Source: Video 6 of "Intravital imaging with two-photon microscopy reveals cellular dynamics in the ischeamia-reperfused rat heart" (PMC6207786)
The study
The authors hold the surface of the beating heart with a suction stabiliser in anaesthetised, ventilated rats with the chest wall removed, and image the left ventricle by two-photon microscopy, with and without ischaemia/reperfusion (temporary closure of the left anterior descending coronary artery with a balloon).

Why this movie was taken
It belongs to the motion analysis of injured heart muscle. The rat is a transgenic Lewis rat expressing GFP ubiquitously (green; cardiac myocytes). The shared legend for Videos 6 and 7 lists red as isolectin B4 (capillary endothelium) and as TMRE (mitochondrial membrane label), and blue as dextran (blood flow); which red dye is used here is not stated. Ischaemia/reperfusion was 15 min/15 min or 30 min/30 min; the methods list both for this figure panel. Single panel, 512 × 512 pixels, acquired at 15 frames/s and played in real time; no clock printed. The scale bar in the frames is 100 µm (the legend says 20 µm). It is unclear how far the frames were motion-corrected.

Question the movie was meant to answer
How does the heart muscle move during beating after injury, and is the motion the same across the field?

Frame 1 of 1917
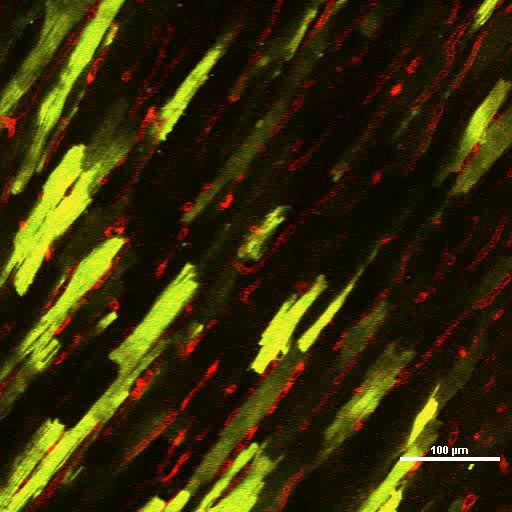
This is the left ventricular wall, built from rod-shaped cardiomyocytes joined end to end and bundled in parallel, with capillaries running between them. Normally, each action potential spreads through gap junctions at the intercalated discs, calcium triggers sarcomere shortening, and the connected cells pull along their shared axis. Constant oxidative ATP supply powers both contraction and relaxation. Ischaemia and reperfusion disturb that supply and calcium handling, so the movie asks whether injured muscle still moves uniformly.

Here the myocytes share one oblique axis, and some end in blunt, stepped faces, probably intercalated discs. GFP is strikingly uneven despite its ubiquitous transgene: bright cells lie among faint and dark ones. The dark territory is probably mostly low-expressing myocytes rather than lost tissue, since vessels still thread through it. The second label traces thin paired walls and small rings beside the myocytes, which fits isolectin B4 on capillary endothelium better than TMRE, which should fill the mitochondria-rich myocytes.

The bright myocytes remain elongated, with fine lengthwise striping and no obvious contracted, rounded cells. Their clean outlines suggest a relatively quiet moment, perhaps diastole, but one frame cannot establish beat phase or contractile health. With no visible dextran signal, capillary flow cannot be judged either.

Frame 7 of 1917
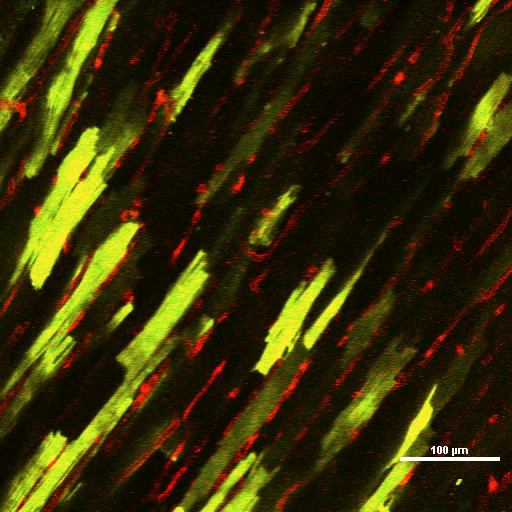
The left ventricular wall has shifted, and not as one rigid sheet. One scan is shown repeatedly through the first frames, so the shift occurs between two consecutive scans, only about 0.07 s apart at 15 scans per second. In the upper and left parts of the field, myocytes move by 15-20 µm, a cell width or less. Toward the bottom, some barely move and others shift 5-10 µm the opposite way. Labelled vessel walls travel with neighbouring myocytes, as expected if extracellular matrix tethers them together.

Several central myocytes look about a tenth longer, while one nearer the top looks shorter. This could be uneven strain, with some muscle stretched passively while connected muscle shortens. However, movement during the line-by-line scan can stretch or squeeze cells in the same way, and some may have tilted through the optical plane.

A shift this quick fits a heartbeat more easily than ventilation or slippage under the stabiliser. Two scans cannot assign systole or diastole, or show that injury caused the unevenness.

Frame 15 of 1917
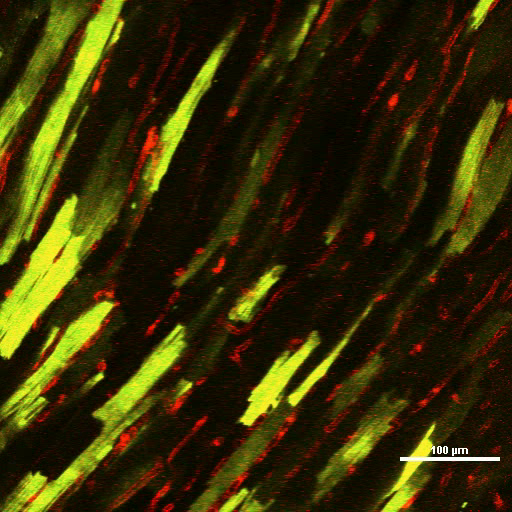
The ventricular wall lurches along its fibre axis, probably in a heartbeat. Between two consecutive scans, about 0.07 s apart, the upper-left and central myocytes move roughly 65-85 µm by the printed scale bar, far more than in the earlier shift. Motion this fast is not expected from ventilation. The same cells and neighbouring vessel rings remain recognisable, so the tissue mostly slides within the plane, with endothelium carried alongside muscle.

Movement is small at the very top, greatest in the upper-left muscle and about 40 µm toward the lower right. The upper myocyte appears over one and a half times longer, whereas central myocytes appear about a tenth shorter. Sarcomeres could shorten that much in systole, but such extreme stretch is implausible. The change from still to displaced muscle lies at a similar scan height on both sides of the field. The lurch probably began while that level was being scanned, and lines scanned later probably caught the muscle already returning. This weakens uneven strain as the reading. Any effect of injury remains unresolved.

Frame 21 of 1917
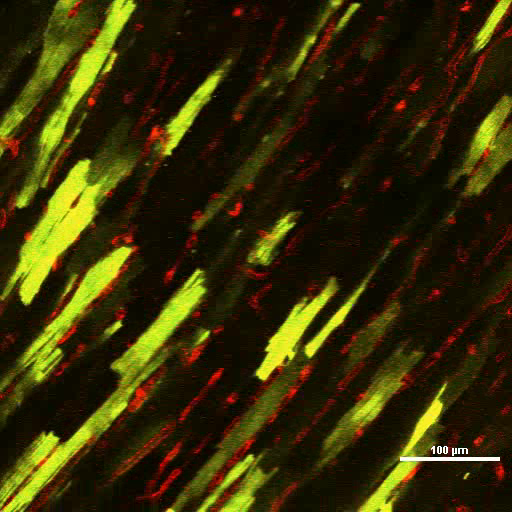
The ventricular wall swings back by the very next scan, about 0.07 s later, so the lurch was a brief, reversible pulse rather than lasting slippage. Most central, left and right-hand myocytes travel about 50-60 µm along or obliquely to their fibre axis. The same endothelial rings and paired walls remain beside them, so muscle and capillaries again move as a tethered unit. Elastic recoil of titin and matrix probably contributes to such a return, and a pulse this short fits a heartbeat better than ventilation.

The upper myocyte, previously greatly elongated, now appears about 40% shorter. Central myocytes change by less than a tenth, and muscle at the very top still lies displaced, having shifted slightly the opposite way. The top was probably scanned just before the lurch in the earlier frame and late in the return in this one. That fits a beat starting partway through the earlier scan better than one cell contracting violently, so its "stretch" was probably mostly distortion.

Without an ECG the return cannot be called diastole, and it does not yet reveal injury.

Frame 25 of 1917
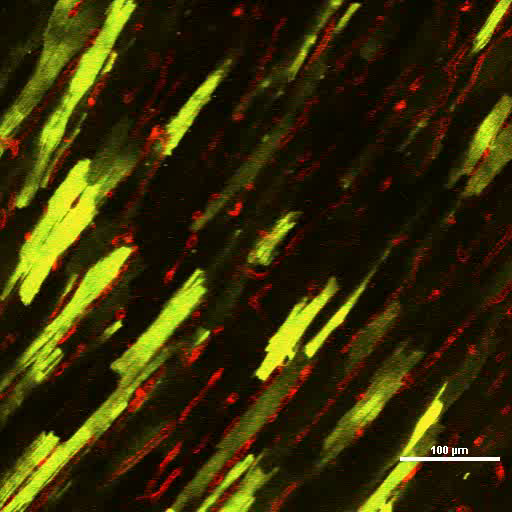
These frames show no new moment of the ventricular wall. Myocytes, stepped cell ends, endothelial rings and paired walls stay exactly in place because the movie is still displaying the same scan as before. The complete stillness therefore cannot be read as a pause in beating, as diastole, or as injured myocytes failing to contract. It also says nothing for or against ventilation as the driver.

That scan shows the muscle late in its return, with most myocytes within about 15 µm of where they began and muscle at the very top still about 20 µm displaced.

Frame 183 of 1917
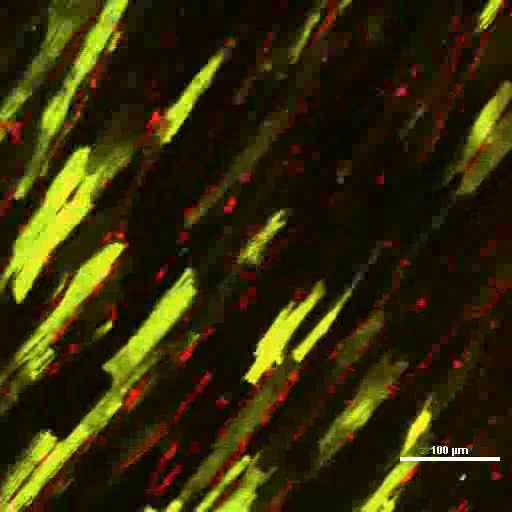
The ventricular wall keeps beating without changing its resting arrangement. Over about 1.5 s of recording the muscle makes six brief lurches, about 0.25 s apart, or near 240 per minute. That is plausible for an anaesthetised rat; another open-chest study reported roughly 290-325 per minute during reperfusion (PMC4055472). The same myocytes lie beside the same endothelial rings, offset by about 7-18 µm, which is within the swing of each cycle. Most keep nearly their earlier lengths, so I see no creep, contracture or loss of cell-to-cell register.

At the last lurch, central and lower-left myocytes slide up to about 80 µm along the fibre axis and briefly appear 40-50% longer, while muscle higher in the wall has barely moved. By the next scan the whole field is already returning. Sarcomeres could hardly stretch that far, and unrelated bundles at the same scan level lengthen together, so line-scan distortion remains the better explanation.

The lengthened form is a single scan held over several frames, not two matching beats. The muscle stays mobile, but healthy neighbours could be pulling stunned myocytes passively.

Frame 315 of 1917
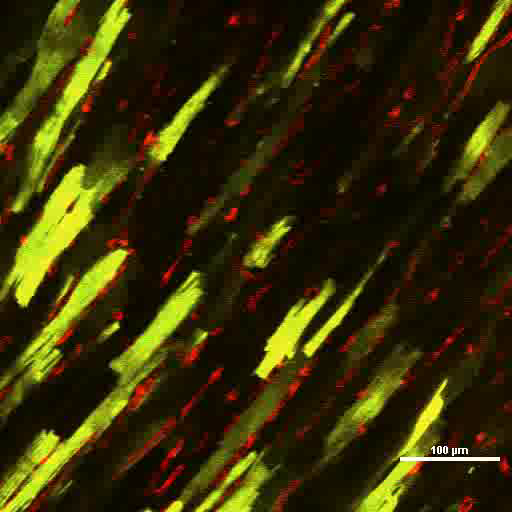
The ventricular wall is still beating around the same resting arrangement. About 1.3 s and five beats on, the same myocytes lie beside the same capillary walls and rings. Most offsets are only 5-20 µm, smaller than the beat's own swing. I see no progressive shortening or rounding, so no sign of developing contracture.

The lurches remain about 0.25 s apart, again near 240 per minute. Views that match exactly are repeats of one scan, so they do not help to set the rate.

At its extreme, the mid-field myocytes slide about 70-80 µm along the fibre axis, the topmost hardly move, and those toward the lower right move about 50 µm. Now the upper-left pair and small central myocyte appear 50-70% longer, while myocytes just below keep their length. Earlier, lower cells looked stretched, so the beat has caught a different level of the scan. That fits scan distortion better than a weak, injured patch. Some real regional variation may remain beneath it.

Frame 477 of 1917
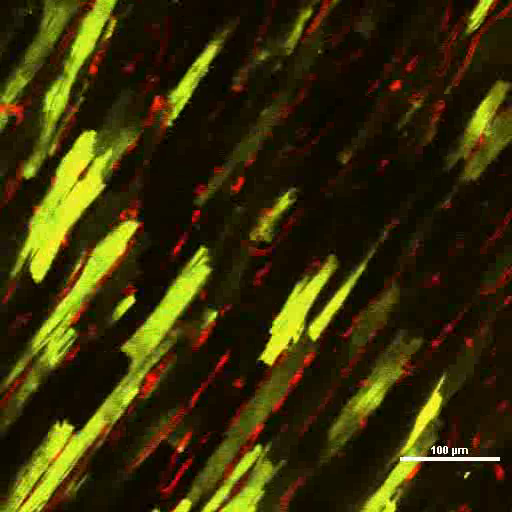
The ventricular wall keeps beating for another 1.5 s without building up damage that shows in its shape. The upper-left and central myocytes sit up to about 30 µm further along the fibre axis and the lower-right ones only about 10 µm, which is within the swing of the cycle. The upper-left pair is only about 5-10% longer, and capillary walls remain beside the same cells, so there is still no sign of contracture or of cells separating.

In one scan the upper-left muscle returns by about 40-55 µm while the lower-right muscle moves only about 15 µm. However, one or two scans earlier the lower-right myocytes had themselves been displaced about 60 µm, lengthened and tilted, while the upper-left pair had not yet moved. The scan runs from top to bottom, so both are probably parts of one lurch, caught first at its start near the bottom and then during its return higher up. Comparable excursions on both sides favour a shared beat over a fixed weak patch, although a small difference from tethering or injury could remain.

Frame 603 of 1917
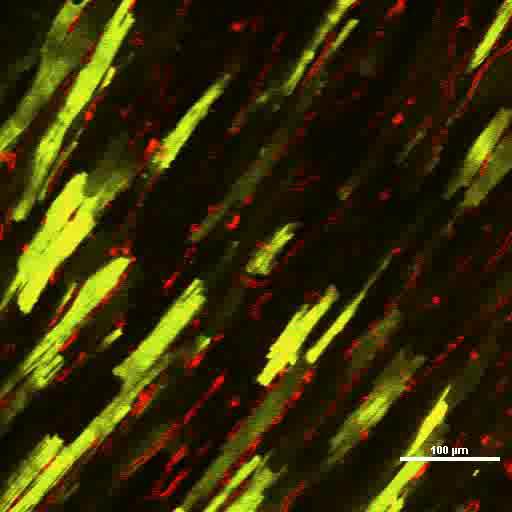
The ventricular wall is contracting rhythmically at close to 240 beats per minute, without a lasting change in its resting arrangement. The lurches over this 1.2 s stay about a quarter of a second apart. This is not a whole number of scans, so successive beats are caught at different stages. Offsets of about 20 µm between similar views therefore need no separate ventilation movement.

Compared with the start of the interval, the upper-left myocytes sit about 40 µm away and the lower-right ones only about 10-15 µm, because the muscle is still returning from a lurch. The same capillaries stay beside the same cells, again without contracture or separation.

At the extreme phase, the upper-left pair and small central myocyte look 50-65% longer, much as in an earlier beat, while lower-right muscle is displaced about 60 µm. A slender myocyte also bows then straightens. A scan caught at the same beat phase explains this better than repeated overstretching of injured cells; unequal anchoring may add a little real regional motion.

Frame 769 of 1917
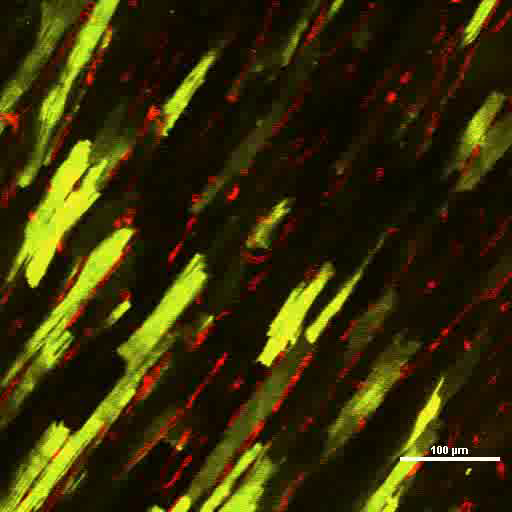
The ventricular wall still returns to much the same cellular arrangement 1.6 s, or about six beats, later, so the injured muscle remains mobile without visible deterioration. The upper-left myocytes sit about 30 µm away, the central ones about 20-25 µm and the lower-right ones about 10 µm. All are within the motion's own range. The paired and central myocytes keep their lengths to within about 5%, and the same endothelial rings lie beside them, again arguing against contracture or cell separation.

In the latest lurch the upper-left muscle shifts about 60-80 µm between scans, against only about 10-20 µm for the lower-right muscle. Myocytes between them look 10-13% shorter at the far position. This is not a fixed gradient: in two other beats of this interval the lower-right muscle reaches 60-70 µm. In the latest beat its peak probably fell between one scan of the lower field and the next. Scan timing therefore explains most of the contrast and could also produce the apparent shortening.

The beat stays regular near 240 per minute, and matching views are repeats of a scan.

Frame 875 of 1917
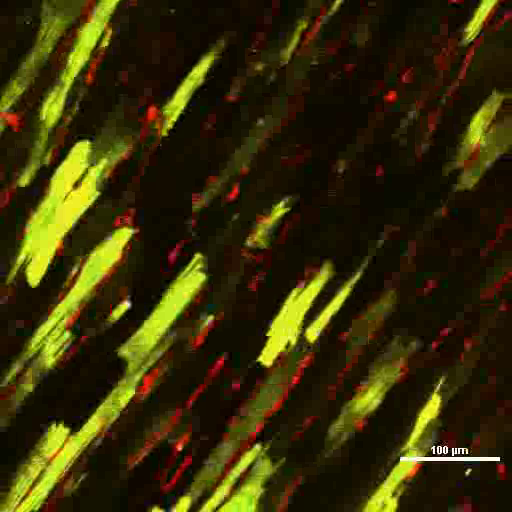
The ventricular wall returns almost exactly to its arrangement of one second ago, four beats earlier. The upper-left pair, central and lower-right myocytes sit within about 2 µm of their earlier positions, with nearly the same lengths. Their elastic attachments survive the beating, without visible contracture or separation. Some capillary walls look fainter, but blocky compression makes that poor evidence of endothelial loss.

About 0.2 s earlier, the upper-left muscle swung about 60-80 µm between scans, the central myocytes about 40 µm and the lower-right muscle only about 5-10 µm. The pair and central cell looked 10-20% shorter at the far position, so sarcomere shortening could contribute alongside scan distortion. Yet in two earlier beats of this same second the lower-right muscle was displaced about 60-70 µm. The gradient in the latest beat thus mainly shows which part of the field was being scanned during the lurch, not a steady regional deficit.

The muscle stays within about 20 µm of rest for roughly three quarters of the time. The beat is a short pulse between longer quiet periods.

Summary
Left ventricular myocytes are joined end to end, so calcium-triggered sarcomere shortening pulls along their shared axis, while titin and matrix help restore length afterward. The movie shows the mechanical result, not calcium, voltage or force. Each scan is held for about seven frames, so the file contains about 274 scans, or 18 s at 15 scans per second.

The muscle beats steadily at about 240 per minute throughout. Each beat is a brief pulse: a jump of 60-80 µm from rest in roughly 25 ms, a return over about 80 ms, then a slight overshoot of about 15 µm and a quiet period. Swing and resting position stay stable to the end. Capillary walls, probably isolectin B4-labelled, travel with neighbouring myocytes. I saw no lasting contracture or cell separation.

The dramatic stretching of some myocytes is mostly scan distortion, because the muscle jumps while the image is being drawn line by line. No separate ventilation swing stands out in the plane. In ventilated mice, lung inflation moved heart tissue mainly in depth (PMC6079295), which this movie could not show well.

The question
The movie answers this largely. The muscle slides along or obliquely to its fibres and returns, and motion is nearly the same across the field. Single scans suggest large differences, but the lower-right muscle also moves 60-70 µm when its beat is caught. Allowing for when each line was scanned, all tracked regions follow one waveform within about 6 ms. Bright myocytes and vessels in the GFP-poor territory have similar swings.

A small gradient remains: the right side moves about 10% less than the left. Around frame 600, two features at the same scan height were displaced 24 µm on the left and 13 µm on the right. Injury, uneven anchoring or passive pulling could each cause this; there is no infarct marker or matched recording before injury.

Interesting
First, GFP is strongly uneven between adjacent myocytes despite the ubiquitous transgene, and the same cells stay bright throughout. The paper's movie of normal myocardium also shows bright and dim cells, so mosaic expression is more likely than GFP loss by injury. I am confident of the pattern, less of the cause. Imaging the same cells before ischaemia would distinguish them.

Second, the field moves almost as a sheet. The swing differs by roughly 15 µm across some 450 µm, only a few per cent strain. Much of the motion could therefore be carried in from neighbouring muscle, with stunned or viable cells looking alike. I am fairly sure of the uniformity, not of the reason. Calcium imaging with ECG gating would test whether these cells contract actively.

Third, capillaries and myocytes stay in register through about 73 beats, suggesting tight matrix coupling. I am fairly confident of the co-motion, less of its mechanism. Gated tracking before and after mild collagen disruption could measure slip.

